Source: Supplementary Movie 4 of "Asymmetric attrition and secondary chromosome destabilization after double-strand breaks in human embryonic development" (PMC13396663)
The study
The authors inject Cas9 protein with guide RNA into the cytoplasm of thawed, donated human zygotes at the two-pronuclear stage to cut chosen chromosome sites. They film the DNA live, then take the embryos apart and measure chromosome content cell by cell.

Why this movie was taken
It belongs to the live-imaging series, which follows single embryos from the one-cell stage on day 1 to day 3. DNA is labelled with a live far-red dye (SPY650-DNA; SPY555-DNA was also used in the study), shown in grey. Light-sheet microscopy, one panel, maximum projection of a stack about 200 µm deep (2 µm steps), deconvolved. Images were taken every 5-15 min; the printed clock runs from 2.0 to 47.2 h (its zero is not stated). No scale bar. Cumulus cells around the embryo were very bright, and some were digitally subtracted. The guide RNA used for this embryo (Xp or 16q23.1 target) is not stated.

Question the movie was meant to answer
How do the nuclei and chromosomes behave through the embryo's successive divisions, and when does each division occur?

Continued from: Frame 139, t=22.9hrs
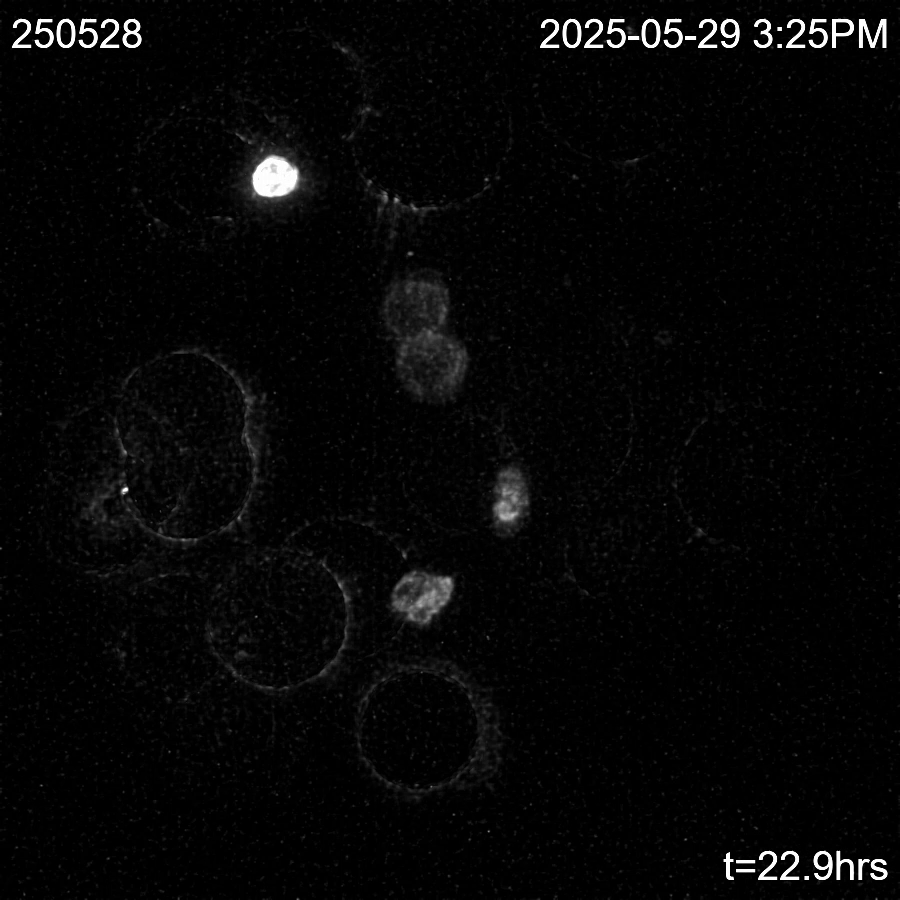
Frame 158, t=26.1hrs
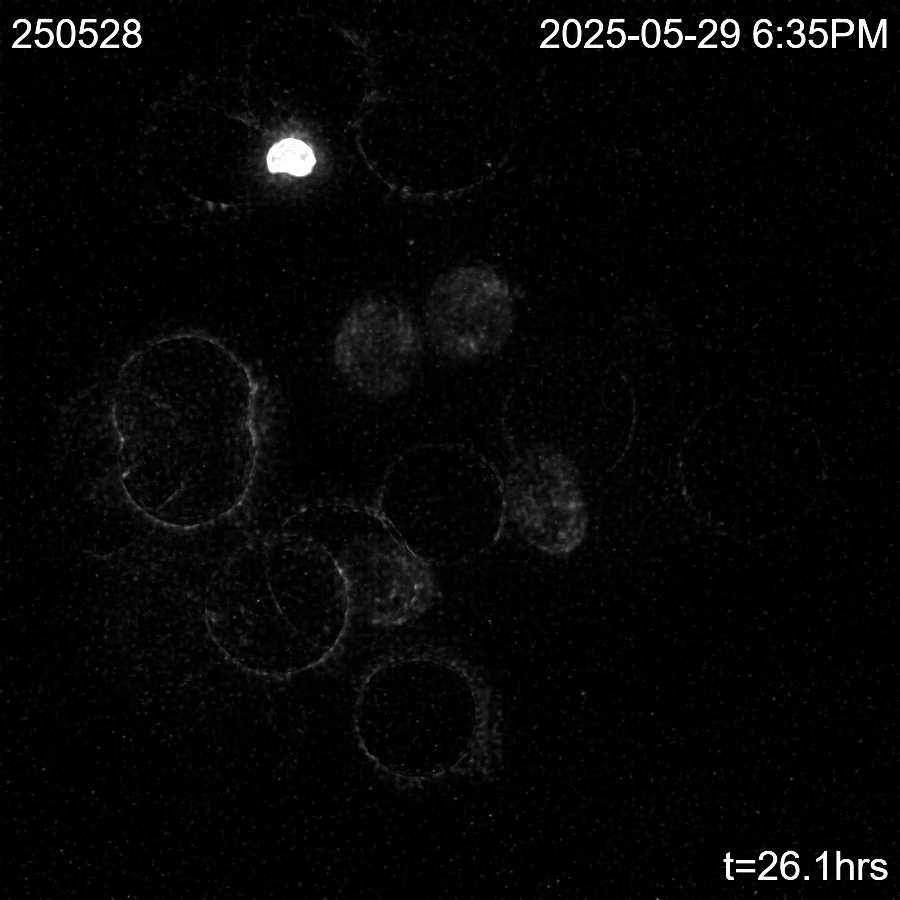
The embryo now has four interphase nuclei, so it is very probably at the four-cell stage, early in its third cell cycle. The leader's two daughter sets, still compact at 22.9 h, are round and diffuse by 23.4 h, and all four nuclei then enlarge and pale. Nuclear import and chromatin decondensation probably drive this growth. DNA replication may be under way, but this dye signal cannot show it.

The two earlier-formed nuclei, which touched in projection, move well apart by 23.9 h, then slowly come back until their edges nearly meet. Their wide separation makes failed cytokinesis less likely, though the membranes are unseen. As in the previous cycle, the return may be microtubule-based recentring, or blastomeres shifting as they pack. The leader's daughters stay apart.

The leader's nuclei look less regular and patchier by 26.1 h, but neighbouring subtraction rings may clip their edges, so I would not infer damage. The earlier fragment has not reappeared as a clear micronucleus.

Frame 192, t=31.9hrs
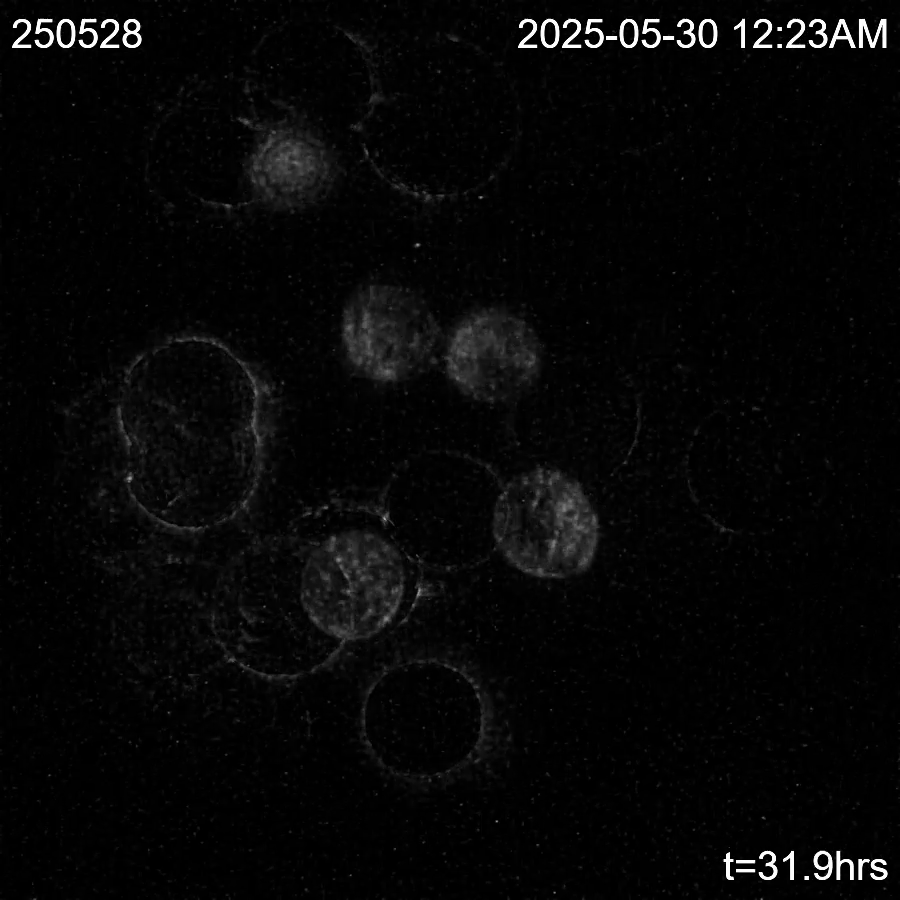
The embryo stays in interphase of its third cell cycle, with all four nuclei still present about nine hours after the second anaphase. The leader's daughter nuclei change most: they enlarge, round up and show clearer margins and coarser chromatin by 30.9–31.9 h. Continued nuclear import probably drives the swelling. Their stronger signal would fit replicated DNA, but depth or dye uptake could explain it too. One has shifted across its neighbouring ring and is now nearly round, so its earlier irregularity was probably clipping rather than damage. The coarser texture could precede condensation, but no threads are resolved.

The other two nuclei stay pressed edge to edge in projection from about 27 to 30 h, then part slightly and turn about each other. Shifting blastomeres would explain this, but such prolonged closeness keeps a single binucleate cell possible; the next mitosis should discriminate.

The pyknotic-looking body becomes a pale disc by 31.9 h, more likely through subtraction than biological recovery.

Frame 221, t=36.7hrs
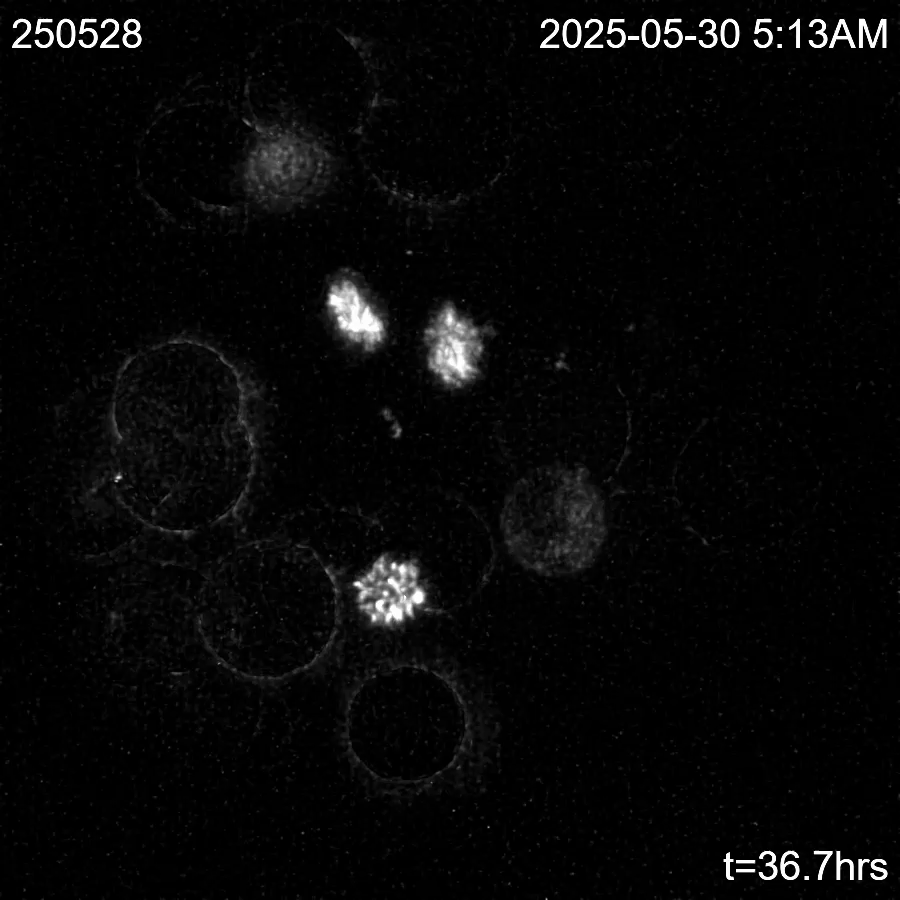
Three of the four nuclei have now entered the embryo's third mitosis, about 14 h after the second anaphase. One of the former leader's daughters and one of the paired nuclei both turn from clumped or streaky chromatin into condensed masses between 35.9 and 36.1 h, presumably as their envelopes break down. The other paired nucleus follows between 36.6 and 36.7 h. By 36.7 h the leader's daughter has a rosette of short chromosomes, and both paired cells have compact, elongated masses, probably forming plates. The leader's other daughter remains round and diffuse, so cell-cycle timing differs even between sisters.

A small DNA body emerges at the edge of the first paired nucleus by 34.2 h, then brightens and draws away while that nucleus is still in interphase. It shows two foci by 36.1 h and lies well off the condensed chromosomes, perhaps as sister copies coming apart. The second paired nucleus also has DNA outside it: a speck lies beyond its edge at 36.6 h, while its outline is still round. Both cells descend from the blastomere that carried the earlier fragment, so inherited micronuclei now condensing are plausible. An acentric piece would lack kinetochores to draw it onto the spindle, but a Cas9 origin is untested.

The paired nuclei condense as separate masses some 40 min apart, which favours two blastomeres, although one binucleate cell is not excluded.

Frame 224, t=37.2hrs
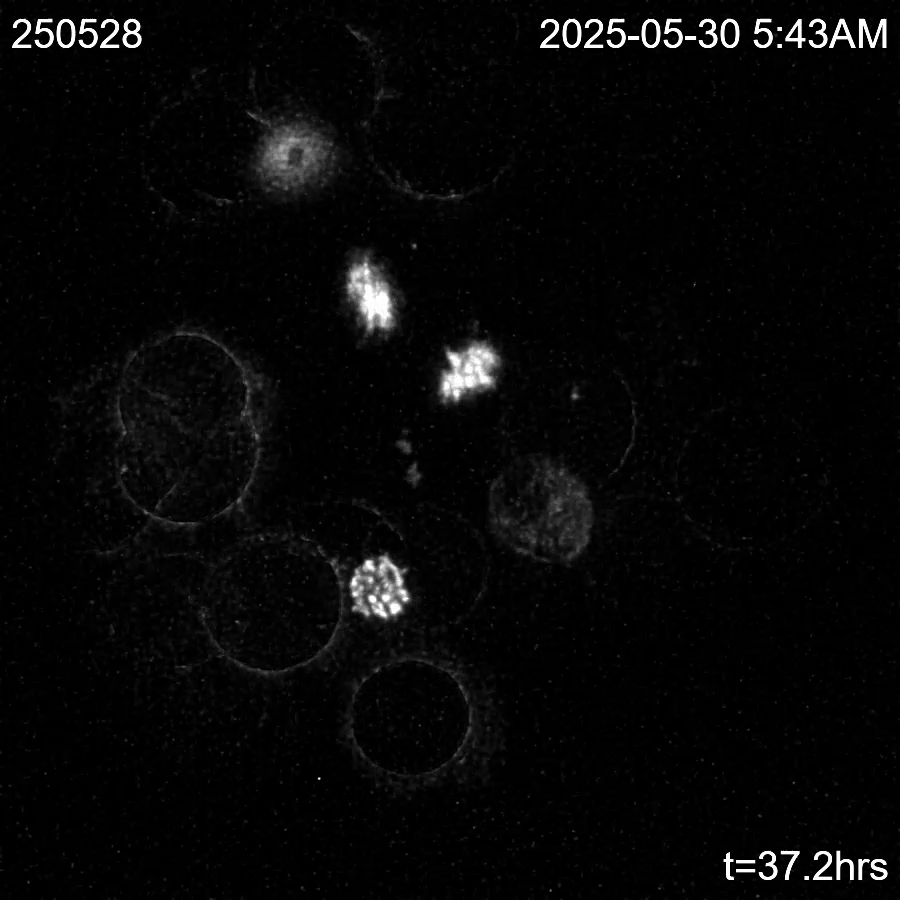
Three blastomeres are held in their third mitosis, still before anaphase, while their spindles finish gathering the chromosomes. The rosette tightens to about three-quarters of its area and its outward arms draw in, leaving a disc of dots. In the previous division a similar disc split within minutes, so alignment may be nearly complete. The paired masses narrow or turn without parting, and the second becomes notched and oblique, suggesting a rotating spindle or a plate still being assembled.

The two DNA foci off these spindles drift farther from the first paired cell's chromosomes and apart from each other, and never join a plate. They could be two fragments, or sister copies of one acentric piece losing contact; failure to congress fits DNA without working kinetochores, though a Cas9 origin is unproven. The speck beyond the second mass also stays outside.

The fourth nucleus becomes less round and more streaked, perhaps starting prophase, but it remains dim and no discrete chromosomes are resolved.

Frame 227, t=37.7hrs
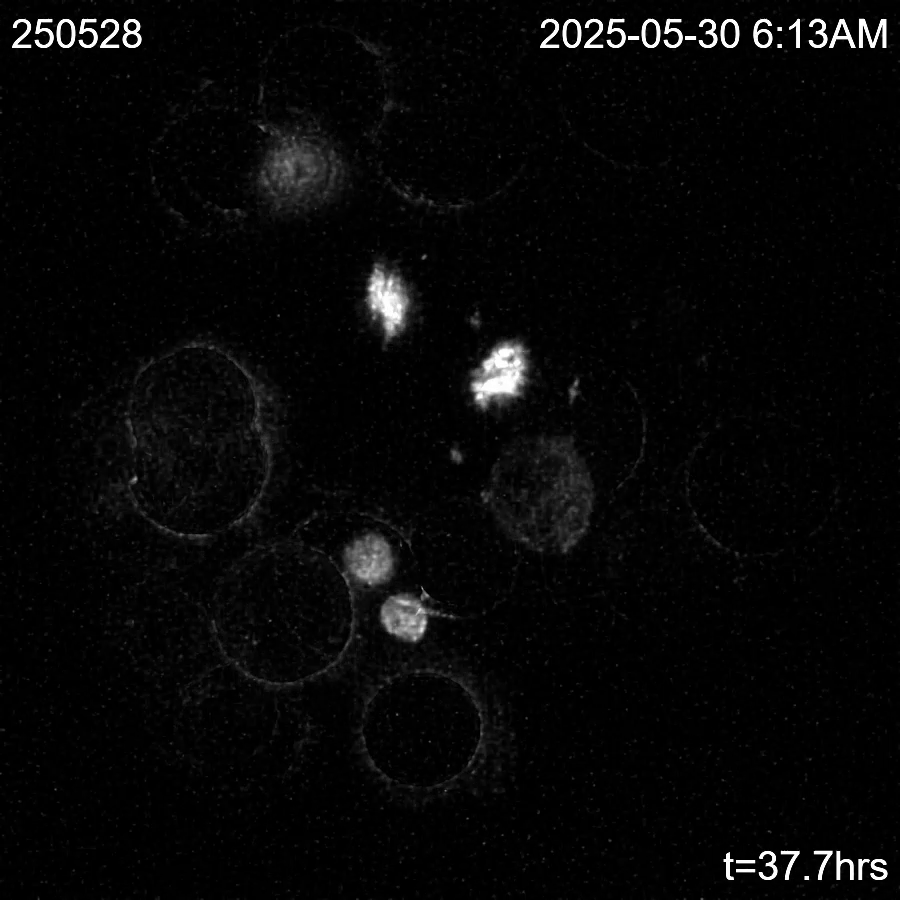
The former leader's daughter completes chromosome segregation while its three counterparts lag, so the third division is clearly asynchronous. Its disc splits into two overlapping, dotted sets by 37.4 h, which draw together into compact clusters by 37.6 h and become smooth, paler and separate by 37.7 h. APC/C activation has probably released cohesion and lowered Cdk1 activity, allowing rapid decondensation. No bridge joins the sisters; the thin strand across one continues along a cumulus ring, so it is probably subtraction residue.

The other two mitotic cells stay condensed, reshaping or turning without clear anaphase, about 1.6 h and 1.0 h after their masses first became compact. Uneven bands in the second mass could be a tilted plate or very early separation. Their checkpoint may still sense unattached kinetochores.

The two off-spindle DNA pieces move apart, and by 37.7 h one lies over the edge of the fourth nucleus in projection, but neither joins a plate. Another faint body shows beside the second mass, on the side away from the flanking speck, possibly more unaligned DNA. The fourth nucleus swells but stays diffuse, so its earlier streaking was not clear prophase.

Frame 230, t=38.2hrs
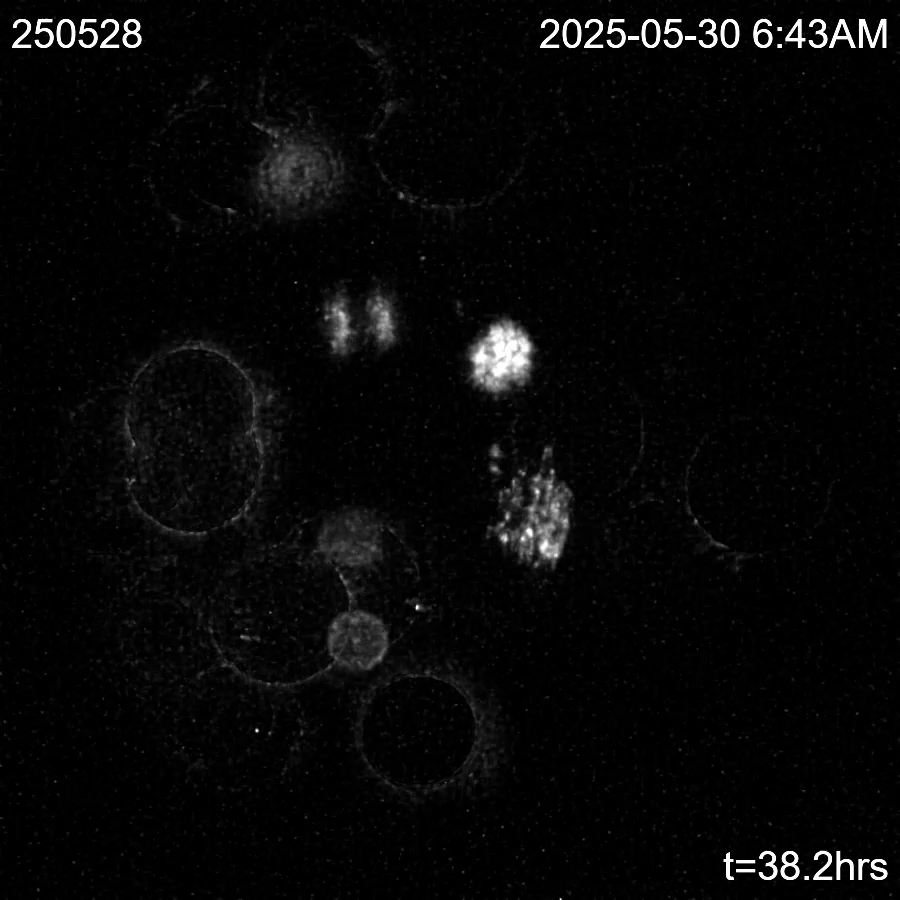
One of the paired blastomeres completes alignment and enters anaphase. Its chromosomes narrow into a tight, edge-on plate by 38.1 h, then part into two parallel sets by 38.2 h, with no obvious bridge or laggard. Its neighbour remains unparted: its uneven bands become a round, dotted disc, probably a plate turning face-on, so early separation now looks unlikely. Because mitotic exit signals usually spread through shared cytoplasm, this asynchrony further favours separate blastomeres.

The fourth nucleus enters mitosis last. Its broad, diffuse DNA contracts abruptly into separate clumps and streaks after 38.1 h and loses its smooth outline, suggesting envelope breakdown and prometaphase. The former leader's daughters swell, pale and move apart as they re-enter interphase.

Two small DNA bodies converge beside the fourth cell's chromosomes. They can be followed there, in steady steps, from the two foci that emerged beside the first paired nucleus. They therefore probably overlap the fourth cell only in projection, though unlabelled membranes leave their present cell uncertain. The piece flanking the second mass approaches it and disappears, perhaps captured or hidden.

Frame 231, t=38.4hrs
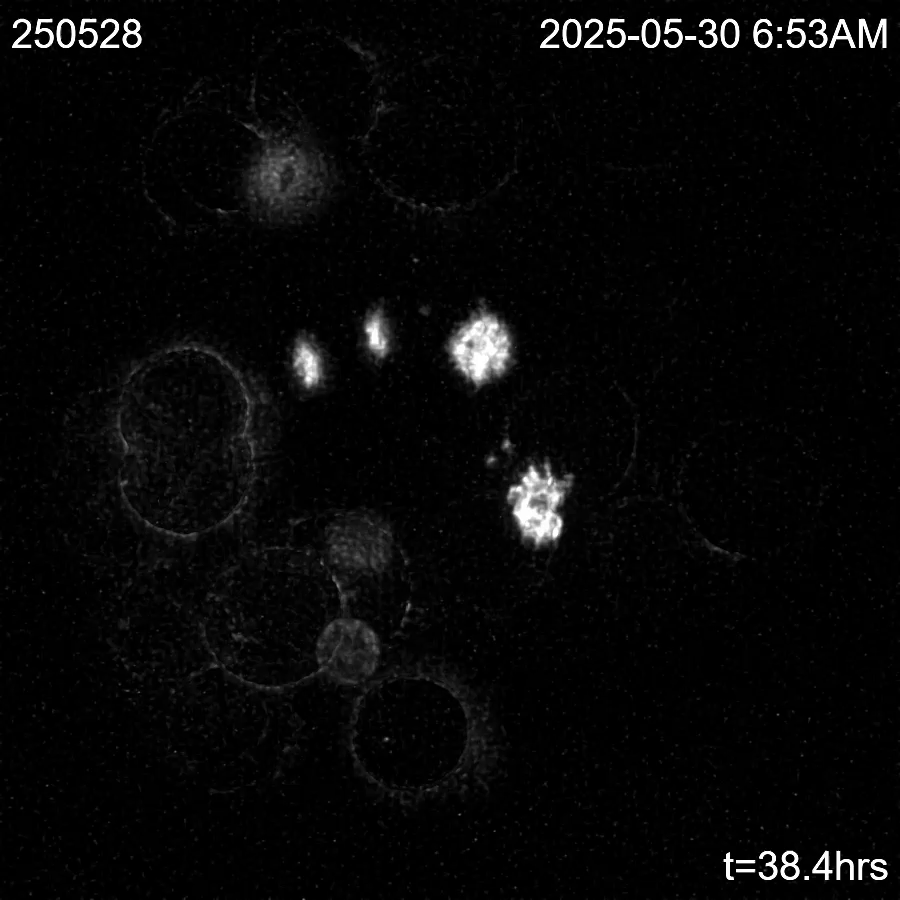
The paired blastomere that had just entered anaphase drives its two chromosome sets poleward. In ten minutes their gap nearly doubles and each set shortens and brightens into a compact bar, with no visible bridge or laggard. Spindle elongation and late-anaphase chromosome packing probably explain this, and the sets' shifting axis suggests the spindle or the whole cell is rotating.

The fourth cell moves rapidly through prometaphase. Its loose streaks draw into a smaller rosette with an open centre, which supports envelope breakdown. In other human cells, chromosomes form a ring around the young spindle before they align. The two small DNA bodies spread slightly and stay outside as the main set contracts, consistent with DNA lacking effective kinetochore attachment, or with another cell's fragments overlapping it.

The second mass remains a dotted disc, apparently a face-on plate still short of anaphase. The faint body between it and the anaphase sets was already on that side before the opposite flanking piece vanished. It is probably a separate piece, and the vanished one's fate stays open.

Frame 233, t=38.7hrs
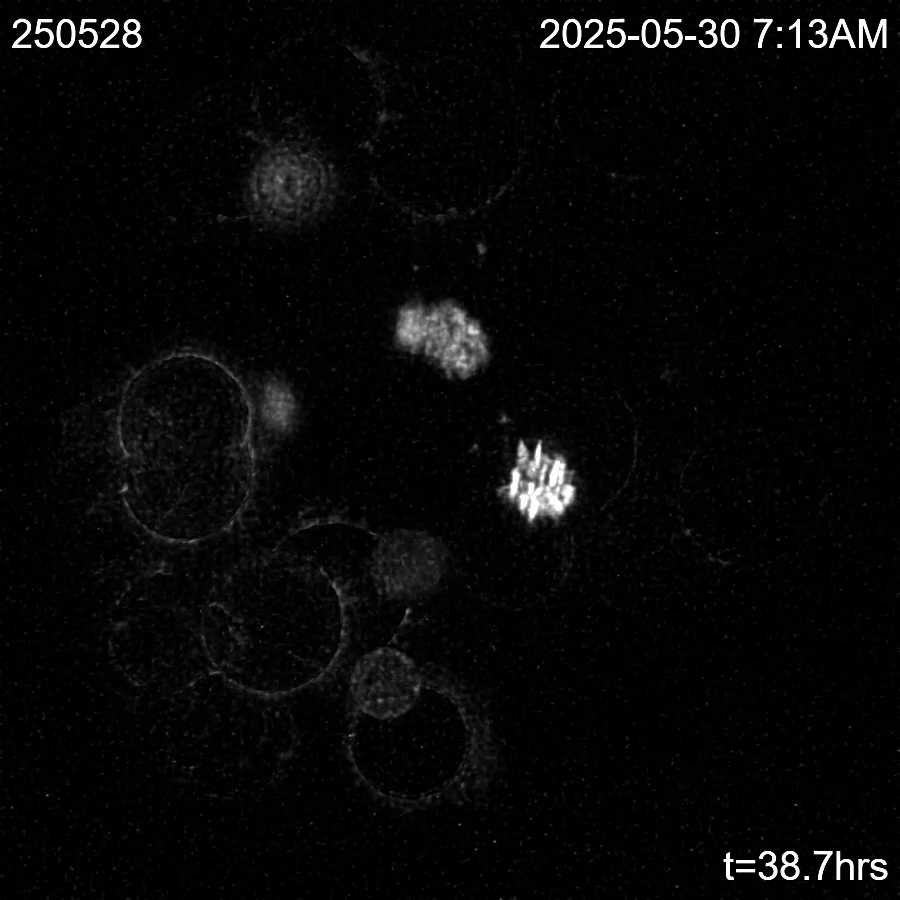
The first paired blastomere is moving from anaphase into telophase. Its two chromosome sets nearly double their spacing again, mostly after 38.6 h, and by 38.7 h the outer set has become a pale, diffuse patch, as expected when falling Cdk1 activity allows decondensation. The inner set now overlaps the neighbouring mass in projection, forming its smoother lobe.

That neighbour has probably begun anaphase too. Its bright disc broadens and tilts by 38.6 h, then turns pale and granular ten minutes later. In the previous division, similar dimming accompanied separation along the viewing axis. The two sets are not yet resolved, so this remains an inference. A small DNA body beside it lies farther from the main mass by 38.7 h, possibly the unaligned piece left behind.

The fourth cell stays condensed. Its rosette's open centre gives way to parallel rods, suggesting chromosomes orienting on the spindle, although movement during the stack may exaggerate this. The two small bodies separate and fade without joining. The former leader's daughters drift together, still in interphase.

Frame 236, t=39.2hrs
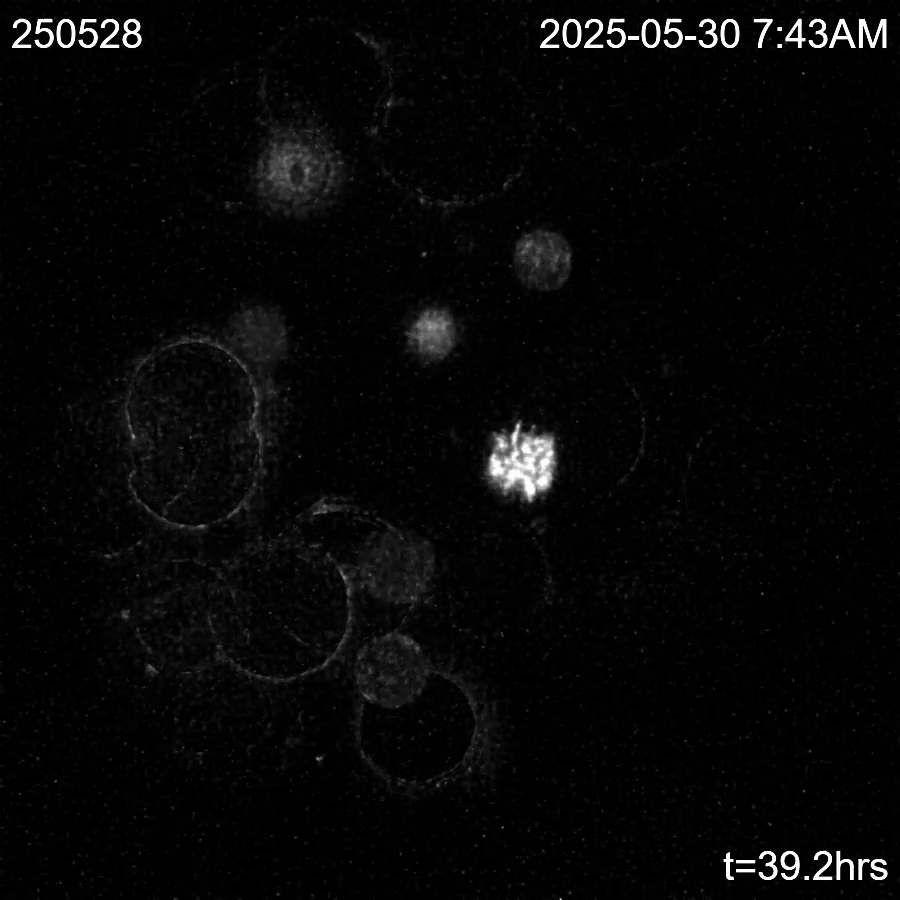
The second paired blastomere has now divided, confirming the anaphase inferred at 38.7 h. By 38.9 h one of its chromosome sets stands clear, while its sister overlaps the first blastomere's inner set. By 39.1 h all three are separate, and both second-cell sets are rounding up without a visible bridge or laggard. By 39.2 h the one nearer the fourth cell is no longer distinguishable, probably because that cell's much brighter chromosomes mask it in projection.

The first blastomere's daughters are further along. The inner set apparently crosses its neighbour and swells into a pale, smooth, round nucleus, while the outer one also expands and fades. Nuclear envelope re-formation and import probably drive this.

The fourth cell alone stays condensed, about an hour after apparent envelope breakdown. Its rods give way to a compact, dotted block, consistent with alignment, but that duration does not yet indicate arrest. The small off-spindle bodies fade from view, so I cannot tell whether daughter nuclei took them in.

